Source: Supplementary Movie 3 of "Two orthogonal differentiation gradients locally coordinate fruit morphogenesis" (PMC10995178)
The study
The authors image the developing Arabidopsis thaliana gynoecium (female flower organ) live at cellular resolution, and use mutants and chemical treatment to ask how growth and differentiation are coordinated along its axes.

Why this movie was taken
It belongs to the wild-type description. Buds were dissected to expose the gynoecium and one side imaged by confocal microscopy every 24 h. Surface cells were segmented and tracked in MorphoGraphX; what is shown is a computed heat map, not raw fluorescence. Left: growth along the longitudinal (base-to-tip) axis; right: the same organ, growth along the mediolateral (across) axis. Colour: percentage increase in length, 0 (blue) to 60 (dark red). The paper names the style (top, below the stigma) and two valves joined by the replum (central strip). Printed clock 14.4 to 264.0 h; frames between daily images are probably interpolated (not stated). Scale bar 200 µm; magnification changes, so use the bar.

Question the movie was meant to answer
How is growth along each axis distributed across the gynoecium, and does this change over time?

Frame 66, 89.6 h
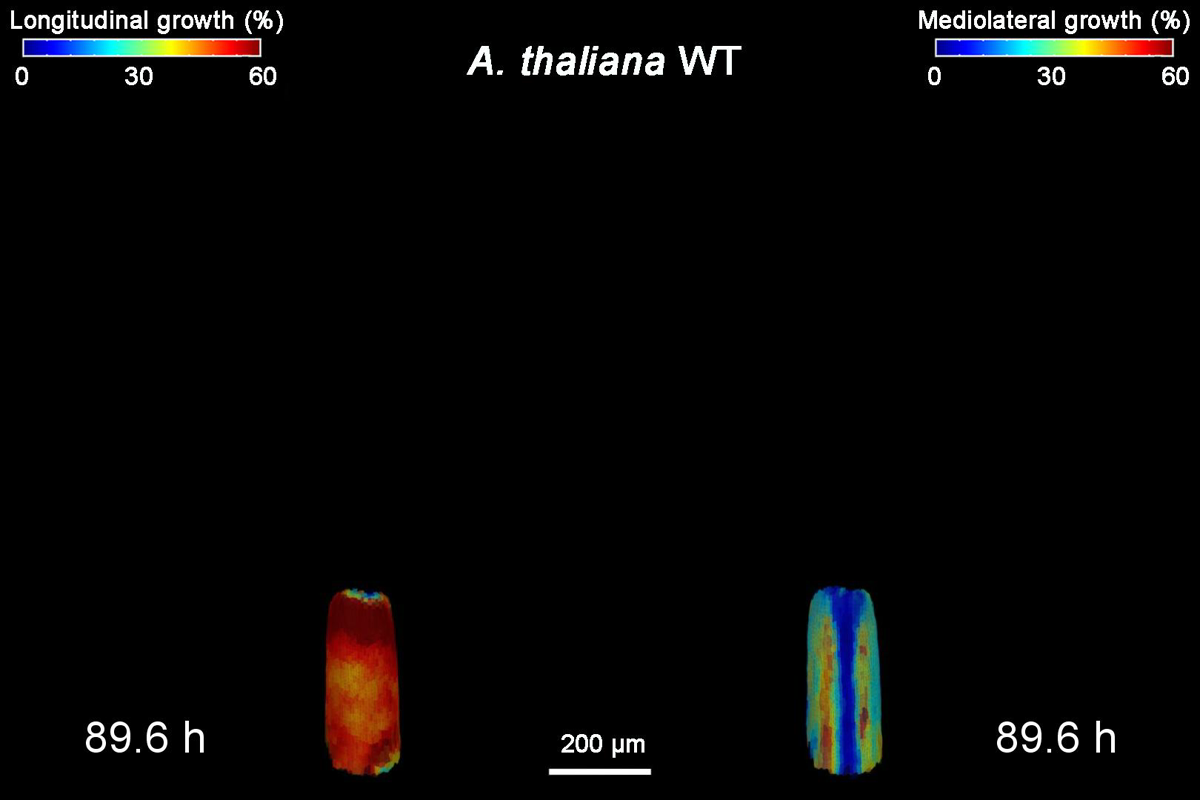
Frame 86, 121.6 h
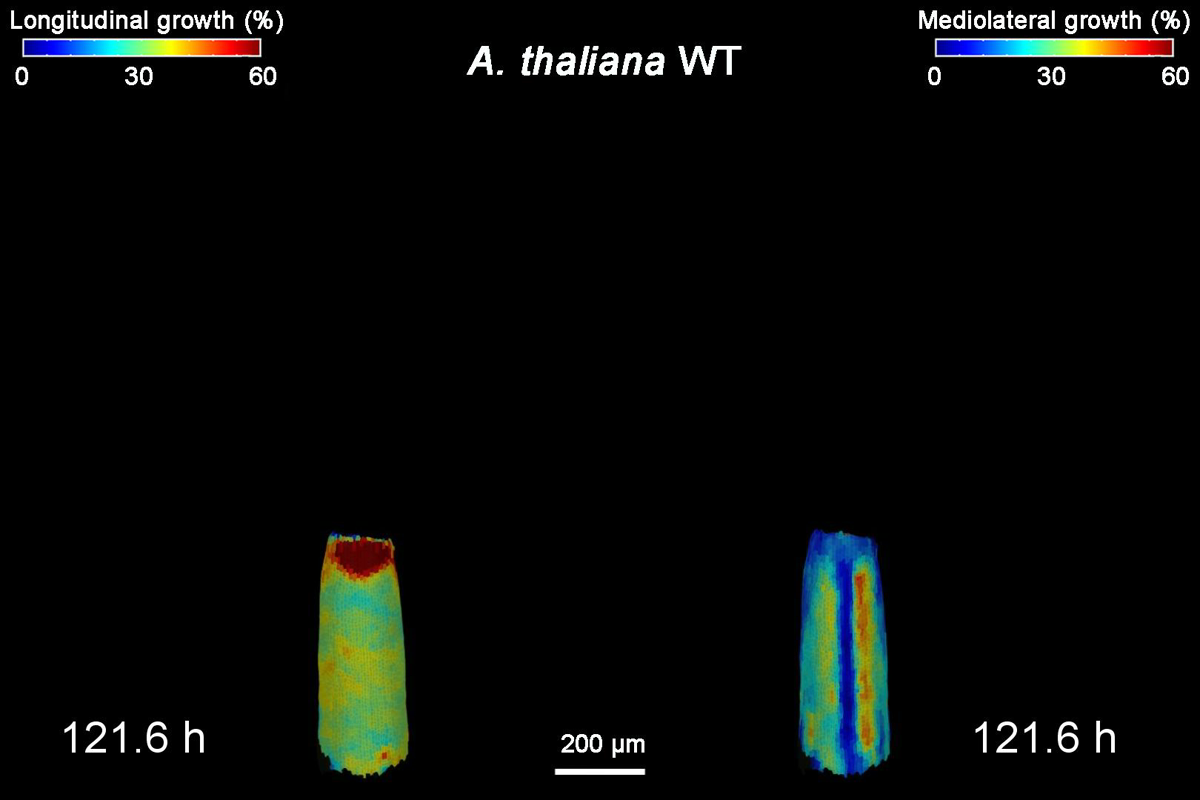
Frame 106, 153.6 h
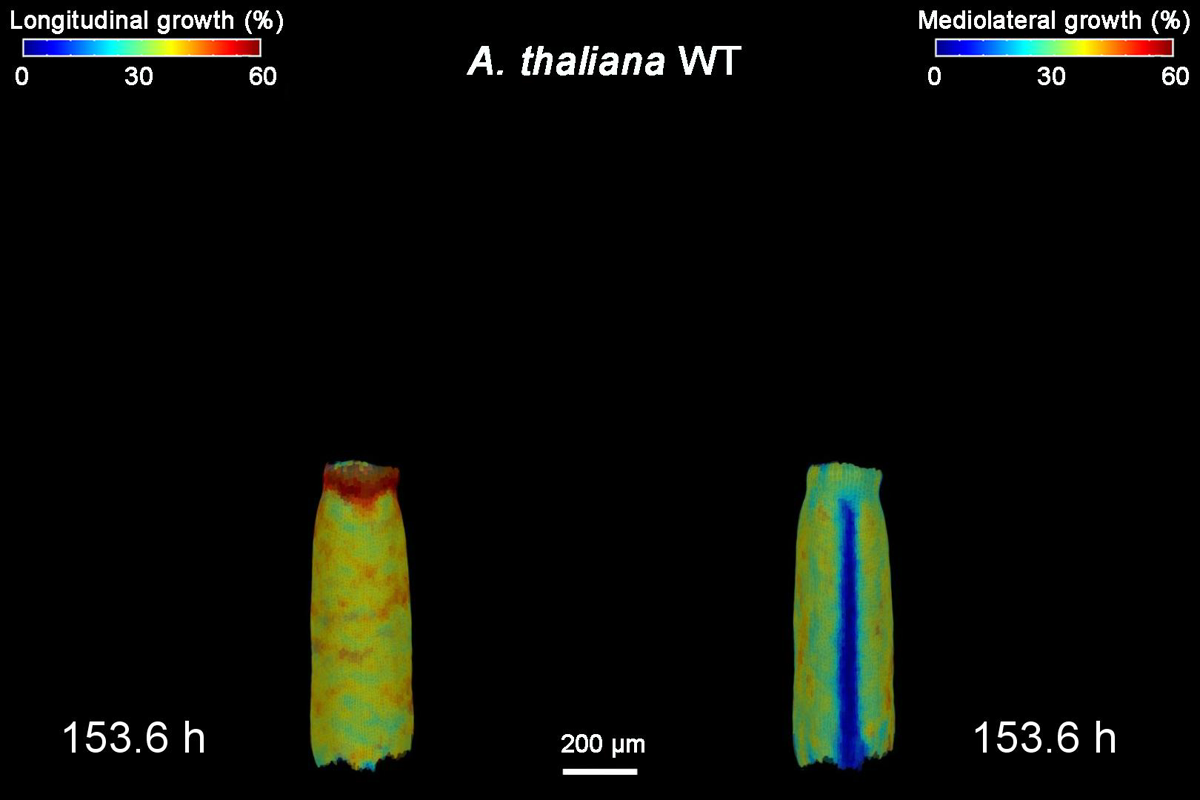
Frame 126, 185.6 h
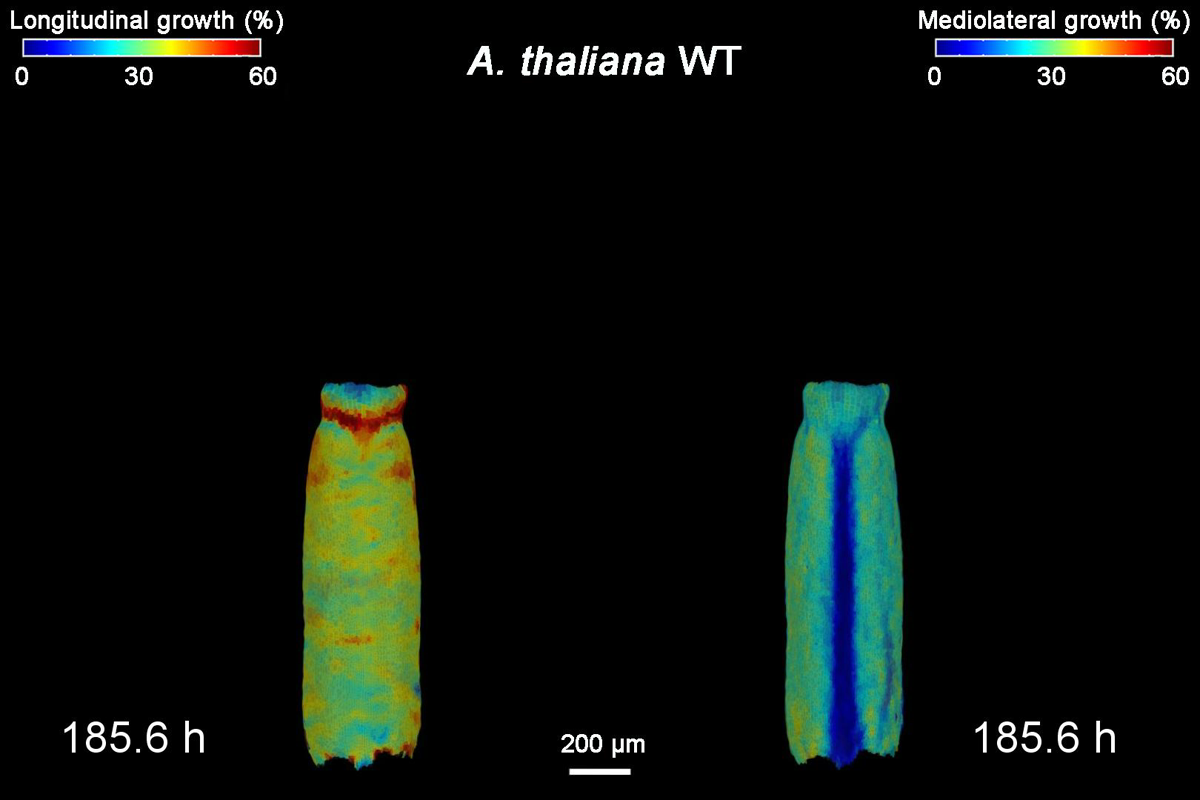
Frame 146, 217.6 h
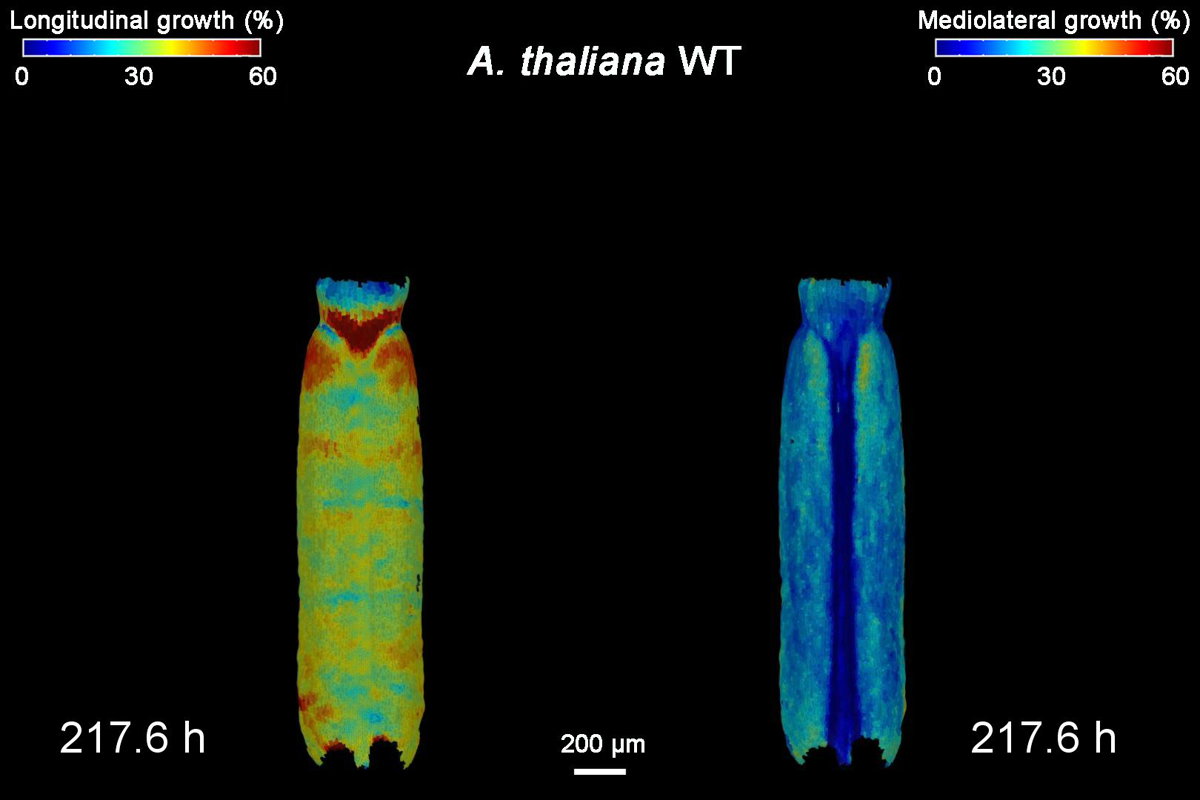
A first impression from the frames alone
The fastest-widening valve cells may be the ones that later join the slowest-widening domain. In the frames, the highest mediolateral growth around 89.6-128 h (about 35-50% per day) lies immediately beside a strip at 0-5%. That peak then disappears, and by 217.6 h the slow strip has broadened from about 30 to 100 µm. Its own growth is too small to explain this. If tissue order is preserved, the added width must come from cells next to the strip, so many of them probably belonged to the former peak. Valve-margin precursors would then pass from maximal to minimal widening in about three days. This goes beyond simple recruitment, because it suggests a local overshoot before arrest. Individual lineages cannot be followed in the heat map.

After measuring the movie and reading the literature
Slow central strip may absorb formerly fast cells
In one Arabidopsis gynoecium the slowly widening central strip becomes about four times wider, and reconstruction suggests, without tracked cells, that its outermost part comes from the inner slope of a neighbouring fast-widening band that slows gradually along with the whole valve.

The decisive test, growth of individual cell lineages across the strip edge, cannot be run from this movie. What follows rests on one organ.

The gynoecium widens mainly through its two valves; the replum between them barely widens. The first reader proposed that the fastest-widening valve cells later become the slowest, as valve-margin precursors.

Seen: true maps occur once a day and show the preceding 24 h. At 96 and 120 h, bands of about 28-58% flank a strip near 6%; by 144 h the valves are almost uniform. The strip below 12% broadens from about 25 to about 92 µm by 216 h. The summit of each band lies about 40 µm from the midline, separated from the strip by a ramp.

Inferred: if cell order is preserved, measured growth lets tissue be traced backwards. The 216 h strip edge traces to tissue growing 35% at 120 h, above nine tenths of the peak in 86% of 2,000 resamplings, but at 96 h, when the peak is highest, in only 36%. These resamplings reuse ten half-profiles of one organ. The summit itself does not join: the 96 h summit enters the strip in 9% of draws and the 120 h summit in 19%. Slowing is gradual (39, 35, 32, 25, 16, 12% on successive days) while the whole valve halves, so no overshoot is needed.

Against the claim: margin identity is untested, and the paper's single-cell plot gives about 20% beside the replum, roughly half the peak, below my trace of the replum edge (29-30%). Averaging in the map, or a trace lying slightly too far out, could explain that difference. Against published lineage sectors, my trace gives 18-21 µm where the figure gives about 17. Those sectors also widen 1.8-1.9-fold, more than the replum means I read from Supp Fig 2d imply, so the strip's own growth may be larger than the first reader assumed. Replum lineages would fill about two thirds of the 216 h strip; at most the outer third is recruited.

The source paper describes and plots the flanking peak and its loss. What remains new is small: the slow strip seems to outgrow the lineage-defined replum and to take in tissue from the inner slope of the peak. I put this at about one in two. Movies 1 and 2 show the same organ and the treated and mutant movies show a different quantity, so there is no repeat and no valid control. The Supp Fig 1 graphic was not seen. Lineage growth plots from the original meshes, in several organs, would decide it.

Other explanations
1. Display effect, about 0.2: maps are labelled averaged (Fig 2 legend), blurring replum and valve values, and the valve falls towards a fixed cut-off. For: at distance 0 from the replum the paper's single-cell plot gives about 20% at 5-6 and 6-7 DAI, lower than my trace of the replum edge (29-30%). Against: the half-way edge gives nearly the same width and origin. 
2. The strip widens mainly by its own replum lineages, about 0.2. For: lineage sectors go from about 34 to 60-67 µm between 5 and 13 DAI, a 1.8-1.9-fold rise, more than the 1.35-1.4-fold I get from the replum means read off Supp Fig 2d; these two published measures disagree as I read them, so 'too small to explain it' is less secure. Against: the 11 DAI strip (about 92 µm) still exceeds replum plus margin (about 65-75 µm). 
3. Valve-margin precursors pass from true maximum to minimum (the first reader's claim), about 0.1. For: the 37 µm position reaches 0.88 of peak at 7 DAI. Against: above 0.9 of peak in only 11% of draws at 6 DAI and 43% at 7 DAI (at 32 µm, 4% and 18%); the single-cell plot gives about half the peak beside the replum.

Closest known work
Nearest: PMC10995178 (source; opened, passages and figures). Same: organ, data, flanking growth peak, its loss by 7-8 DAI, replum lineages. Left as new: only the inferred fate of the inner slope of the peak and the strip being wider at 11 DAI than the lineage-defined replum. 
PMC11757149 (opened, passages): live cell-level growth in Capsella fruit from stage 12 to 14, slightly higher growth near the replum at the valve top; different species and stage, no margin lineage in the passages found. 
PMC3486860 (opened, passages): genetic patterning of replum, valve margin and valve; passages read contain no growth tracking. 
PMC5650620, PMC11723901 (not opened; abstract openings only): SHP2 in the valve margin.

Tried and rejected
Cell tracking in the movie was not attempted: early cells span only a few pixels (estimate) and intermediate frames are cross-fades. Movies 1 and 2 rejected as repeats (same organ). NPA and crc-1 spt-12 movies rejected as controls because they show area expansion. Margin identity could not be tested: no marker. Two profile scripts failed on masking and were fixed in a check. Six-word-level literature leads on boundaries gave nothing closer.

